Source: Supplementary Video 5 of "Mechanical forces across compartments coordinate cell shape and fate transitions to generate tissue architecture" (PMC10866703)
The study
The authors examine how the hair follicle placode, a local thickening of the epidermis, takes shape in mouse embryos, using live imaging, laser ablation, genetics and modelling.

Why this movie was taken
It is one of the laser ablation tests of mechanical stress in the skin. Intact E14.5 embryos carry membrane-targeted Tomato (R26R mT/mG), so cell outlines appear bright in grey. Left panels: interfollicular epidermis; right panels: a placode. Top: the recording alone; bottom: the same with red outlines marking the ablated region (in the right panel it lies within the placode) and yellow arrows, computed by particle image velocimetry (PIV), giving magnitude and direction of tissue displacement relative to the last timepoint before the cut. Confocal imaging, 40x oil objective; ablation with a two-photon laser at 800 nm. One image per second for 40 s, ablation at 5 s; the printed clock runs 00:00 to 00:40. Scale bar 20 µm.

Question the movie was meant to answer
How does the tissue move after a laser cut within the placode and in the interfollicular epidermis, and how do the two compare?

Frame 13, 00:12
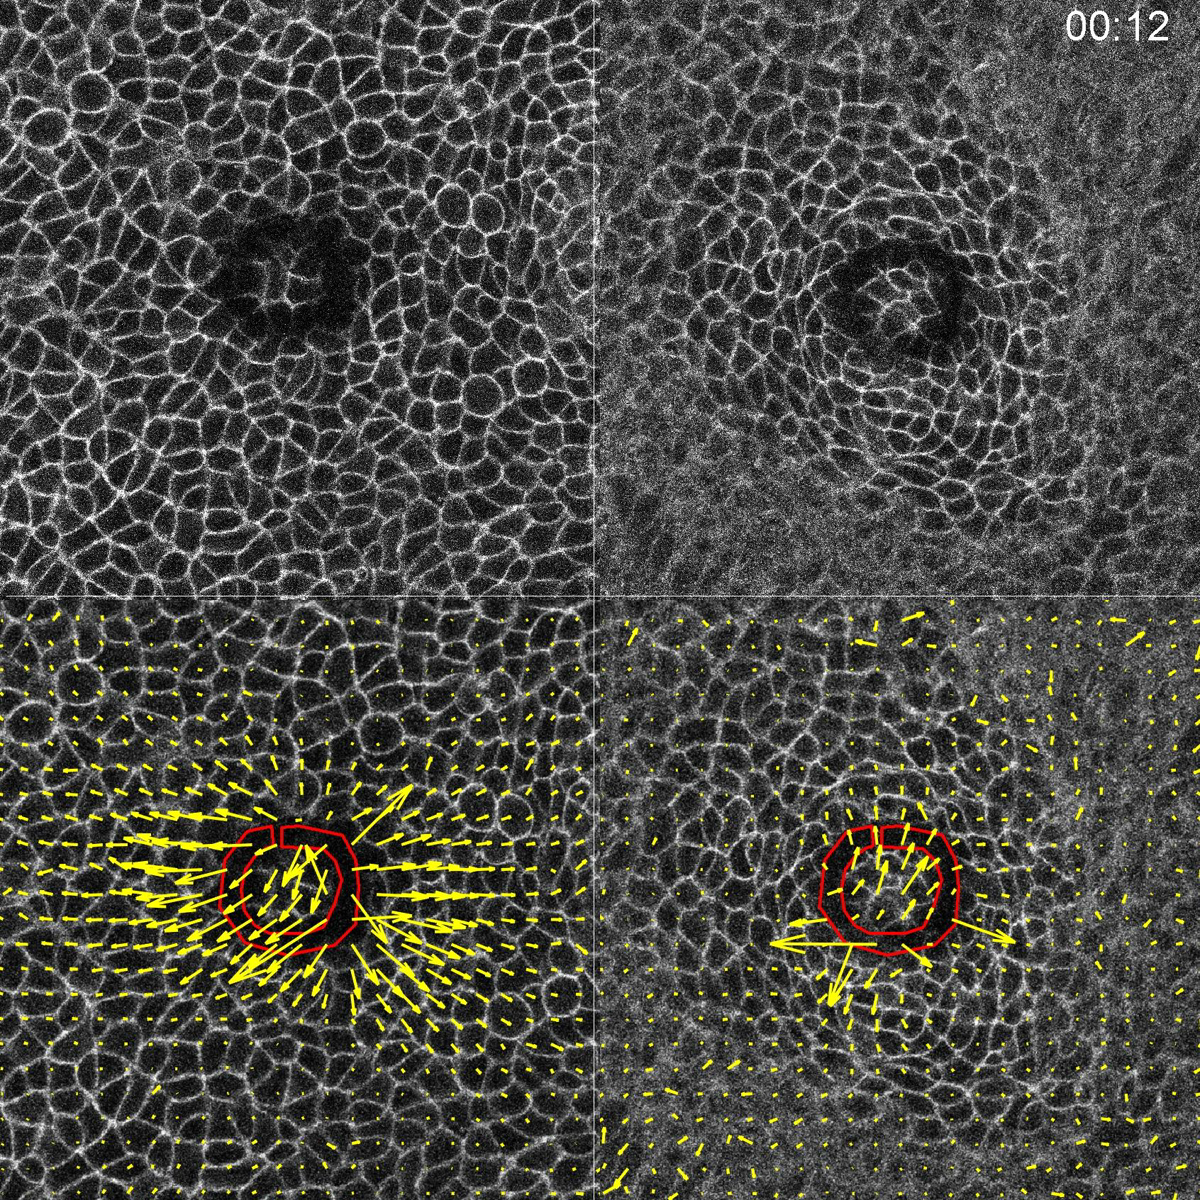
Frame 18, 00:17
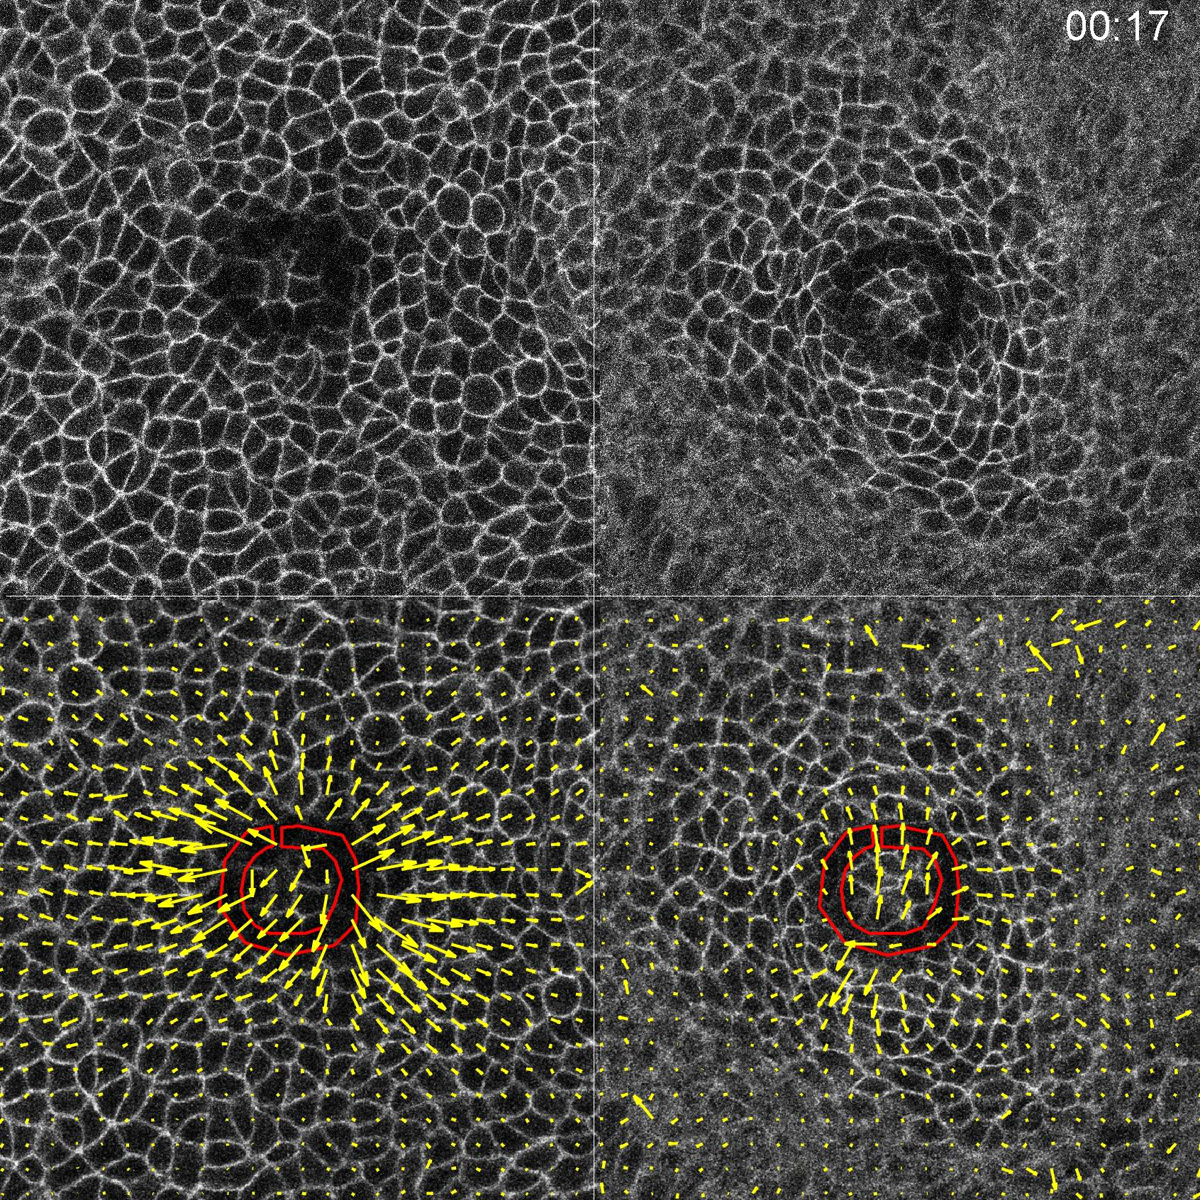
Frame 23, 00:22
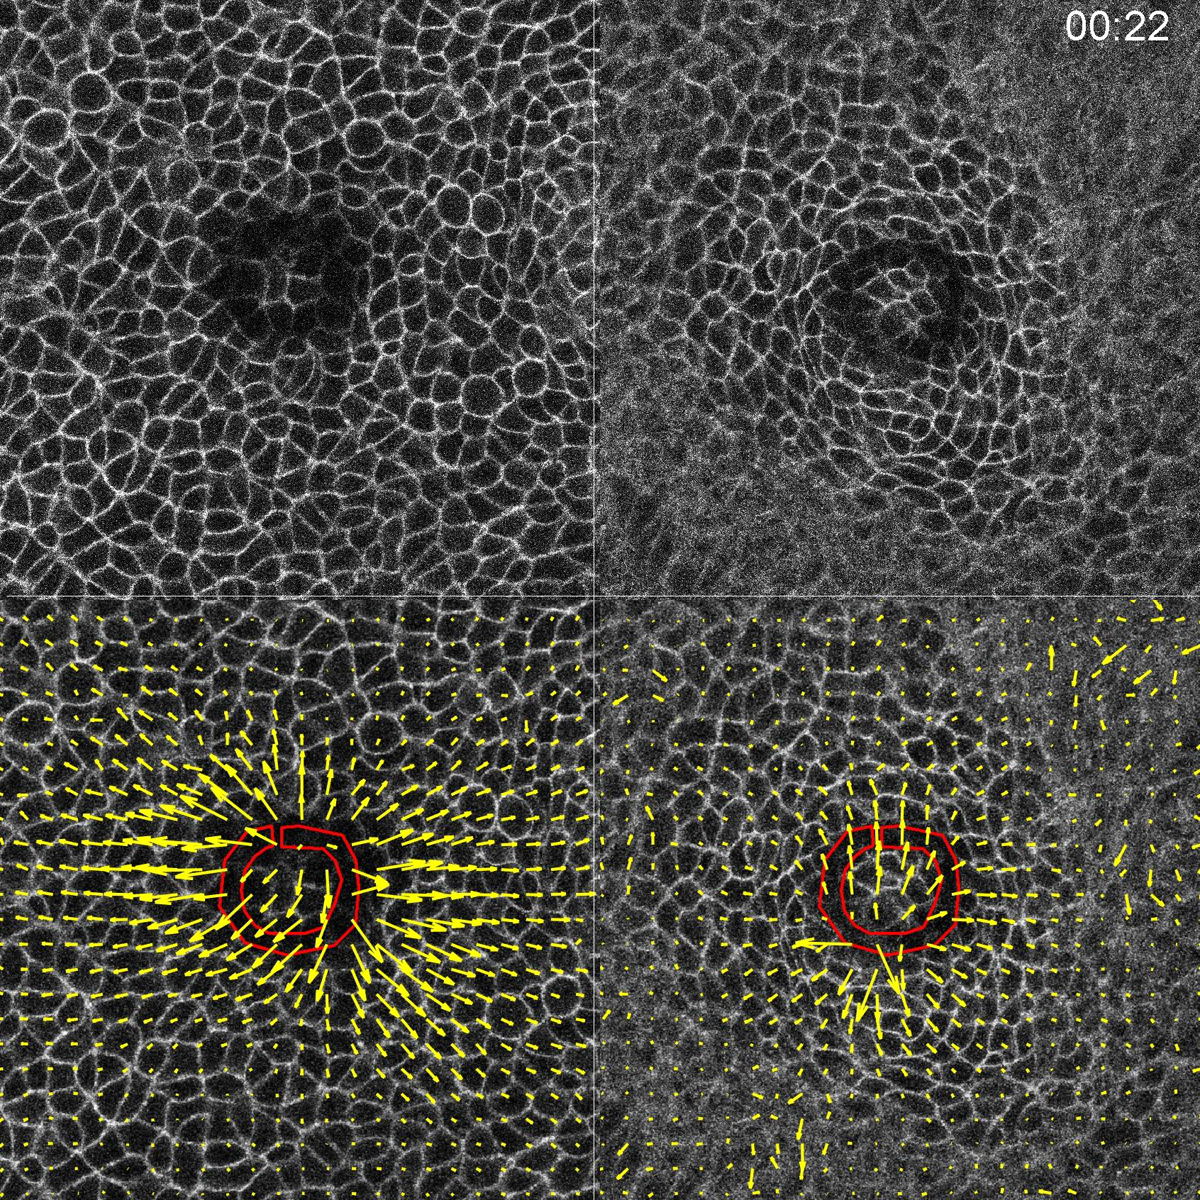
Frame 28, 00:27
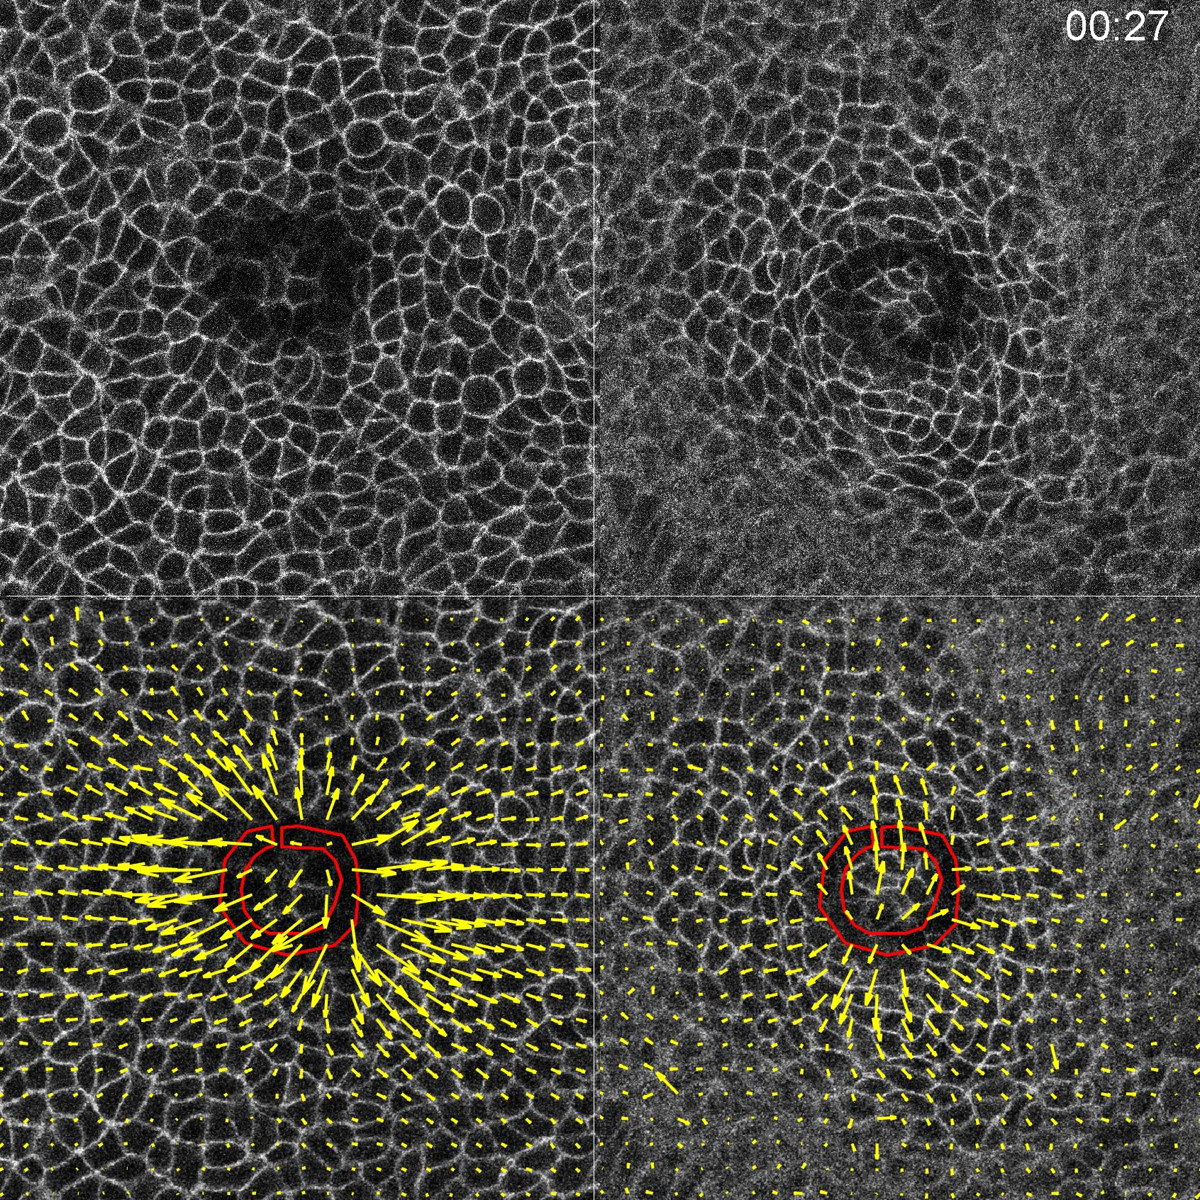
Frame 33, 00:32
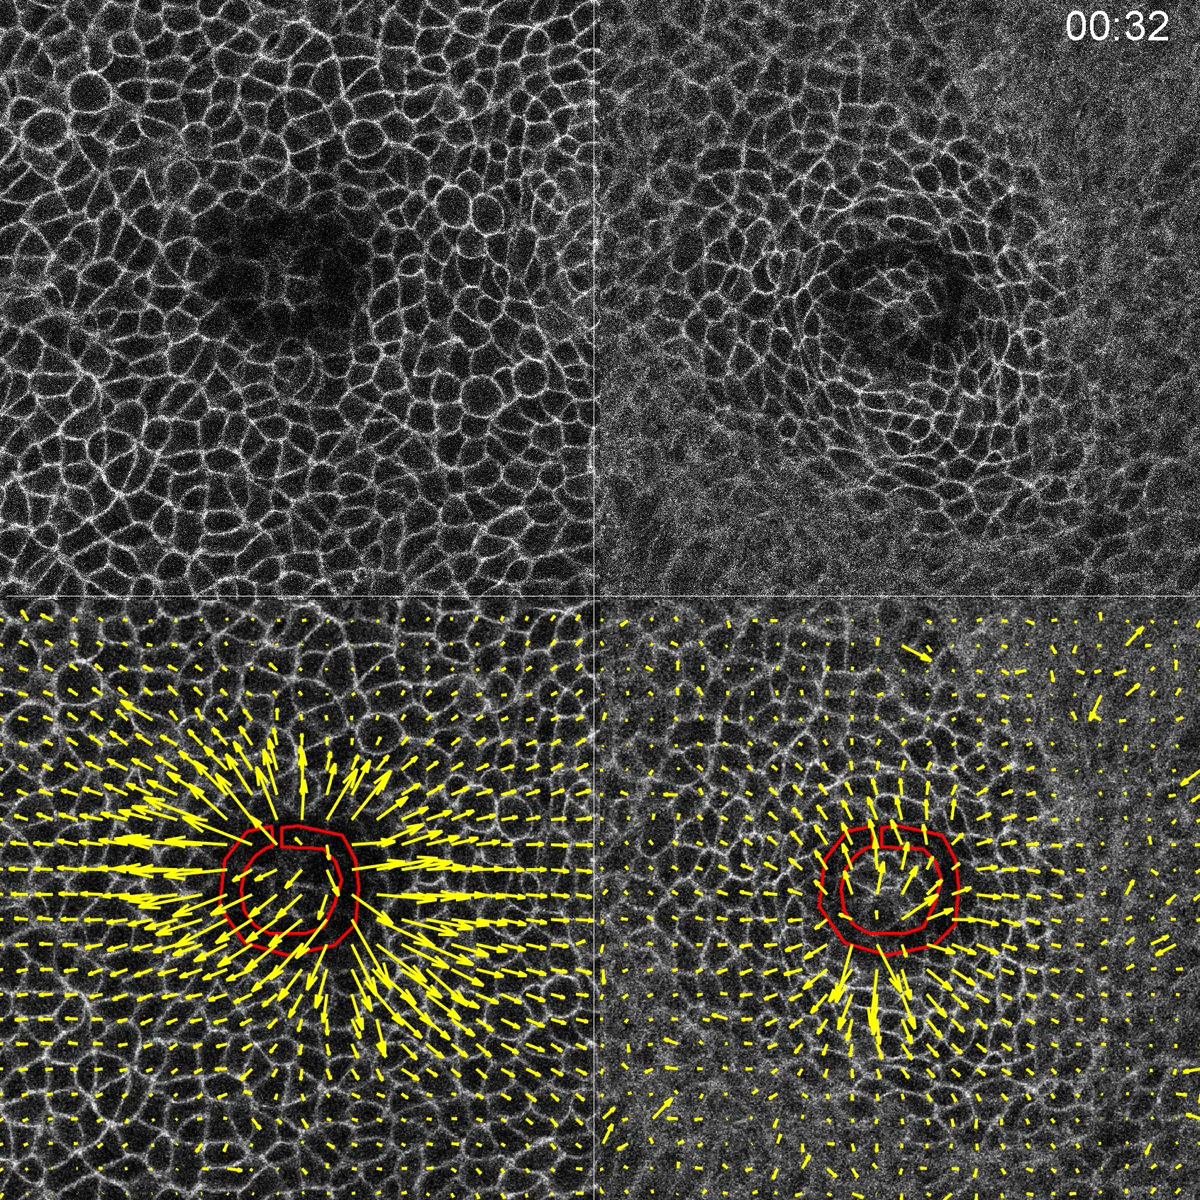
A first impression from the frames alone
Slow opening is nearly equal and nearly constant in speed in two tissues whose first jumps differ about threefold. Seen: from about 00:12, displacement beside both cuts grows by a little under 0.5 µm with no plateau, while the first jumps were about 0.9 and 0.3 µm. Known: a simple tissue relaxing after loss of tension should slow exponentially, with creep scaling with released stress. Inference: the creep may not report pre-existing tension. Candidates are a shared viscous support, swelling of damaged ring cells, or a slow focus change through curved tissue. If so, late displacement should not be used to compare stress.

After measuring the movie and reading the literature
Tissue crept alike beside two unequal laser cuts
In one pair of small ring-shaped laser cuts in mouse embryo skin, tissue beside the cut first jumped about three times further in ordinary skin than in the budding hair follicle, then drifted outward at a similar steady speed in both, but the match holds only close to the cut and was not seen in the paper's two other laser-cut movies.

The decisive tests could not be run: separate fits of jump and creep across the six mice, bleach-only rings, myosin inhibition and z-stacks. The nearest replication, Movie 4, went against a constant-speed creep. All that follows rests on one pair of cuts.

When a ring of cells is cut in a tense epithelium, tissue outside should spring back and then slow as stored tension is spent. Here it springs back but does not slow. Tracking membranes in the unannotated panels, I find that tissue just outside the ring jumped 0.51 µm in interfollicular epidermis and 0.15 µm in the placode (ratio 3.5, 1.8-8.3). From frame 13 to 41 it moved at 16.1 and 15.4 nm/s (ratio 1.05, 0.68-1.56) with no plateau.

The first reader is therefore right beside the cuts, with limits. Further out the match fails: epidermal creep is 1.5 times larger at 44-50 µm from the ring centre and 2.0 times at 62-68 µm. Both tissues first fall back slightly, and the epidermis stalls until about frame 19. The placode jump is one-sided.

The creep belongs to the cut. It is absent in the five pre-cut frames and around pseudo-centres elsewhere, and simulated bleaching produces almost no false motion. Steady focus drift is unlikely; a bulge started by the cut is not excluded, and near-ring epidermal sharpness falls slightly at the end.

It is not general. In Movie 4 both large cuts relax exponentially, with time constants of 14-19 s, as the paper plots for n=7 mice (Extended Data Fig. 2d). In Fig. 2d, read by eye, four of six epidermal and four of six placode totals are smaller than the 0.45 µm creep seen here.

The cause is untested. Yielding of the damaged disc fits the similar near-cut speed. Swelling fits too, and island strain did not decide: the placode island was compressed late (-0.041), the epidermal one was not (+0.004). Ordinary tension release gains from the larger far-field epidermal creep and from the correlation of jump and creep vectors within each tissue (0.74 and 0.64).

The consequence is narrow. The paper's end displacement mixes jump and creep. In this pair that dilutes the near-cut contrast from about 3.5-fold to about 1.6-fold, but its direction, a less tense placode, is unchanged. Fly work already separates early velocity from later recoil (PMC3174941), so this is another instance of a known caution.

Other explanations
(a) Swelling of injured ring cells (about 25%). For: the dim ring pattern stays trackable and the ring widens late; placode island is compressed late (areal strain -0.041). Against: IFE island shows no late compression (+0.004). Tension release predicts the same signs, so the test does not separate them; cell volume is not measurable in one plane.
(b) Ordinary tension release, long time constant (about 20%). For: outward field, jump-creep correlation, larger far-field creep in IFE, clean exponential in Movie 4. Against: equal near-cut speed despite a 3.5-fold jump difference, the IFE stall, no deceleration over the recording.
(c) Focus change (about 10%, nearly all as a bulge started by the cut, which is not excluded; the late fall in near-ring IFE sharpness would fit). Steady drift is unlikely: no pre-cut motion, pseudo-centres near zero. Caution: both panels share nearly the same lateral drift, +0.3 µm in y and -0.4 µm in x.
(d) PIV bias from bleaching or its recovery (<5%): null test 0.002-0.016 µm; slow recovery was not simulated.
(e) Chance equality in one pair: cannot be excluded, and may add to any of the above.

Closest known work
Nearest: PMC3174941 (passages opened), hole drilling in fly amnioserosa; initial velocity from the first 100 ms (13.4 versus 1.8 µm/s) and a separate power-law fit to 5 s, so early and later recoil are already treated as different quantities. Differs: tissue, cut shape, much faster sampling.
PMC10366990 (passages opened): protocol using initial recoil speed as the tension measure and imaging on to a plateau.
PMC10866703 (source, opened): same recordings, end displacement only.
PMC6424563 (opened, passages uninformative; abstract): recoil speed does not map simply onto tension in Xenopus.
PMC5364273 opened, no matching passage. Ten searches found nothing closer; the search engine handled this topic poorly.
Left as new: only the measurement that near-cut creep was similar in IFE and placode after unequal jumps, in 1 pair.

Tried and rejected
Steady focus or stage drift: unlikely from pre-cut slope and pseudo-centres. Bleach-induced PIV shift: rejected by synthetic bleach. Window and reference choice: stable. Universal creep: against by Movie 4 and Fig. 2d values. Equal creep everywhere: rejected by the distance profile. Island strain as a test of swelling versus tension release: inconclusive.

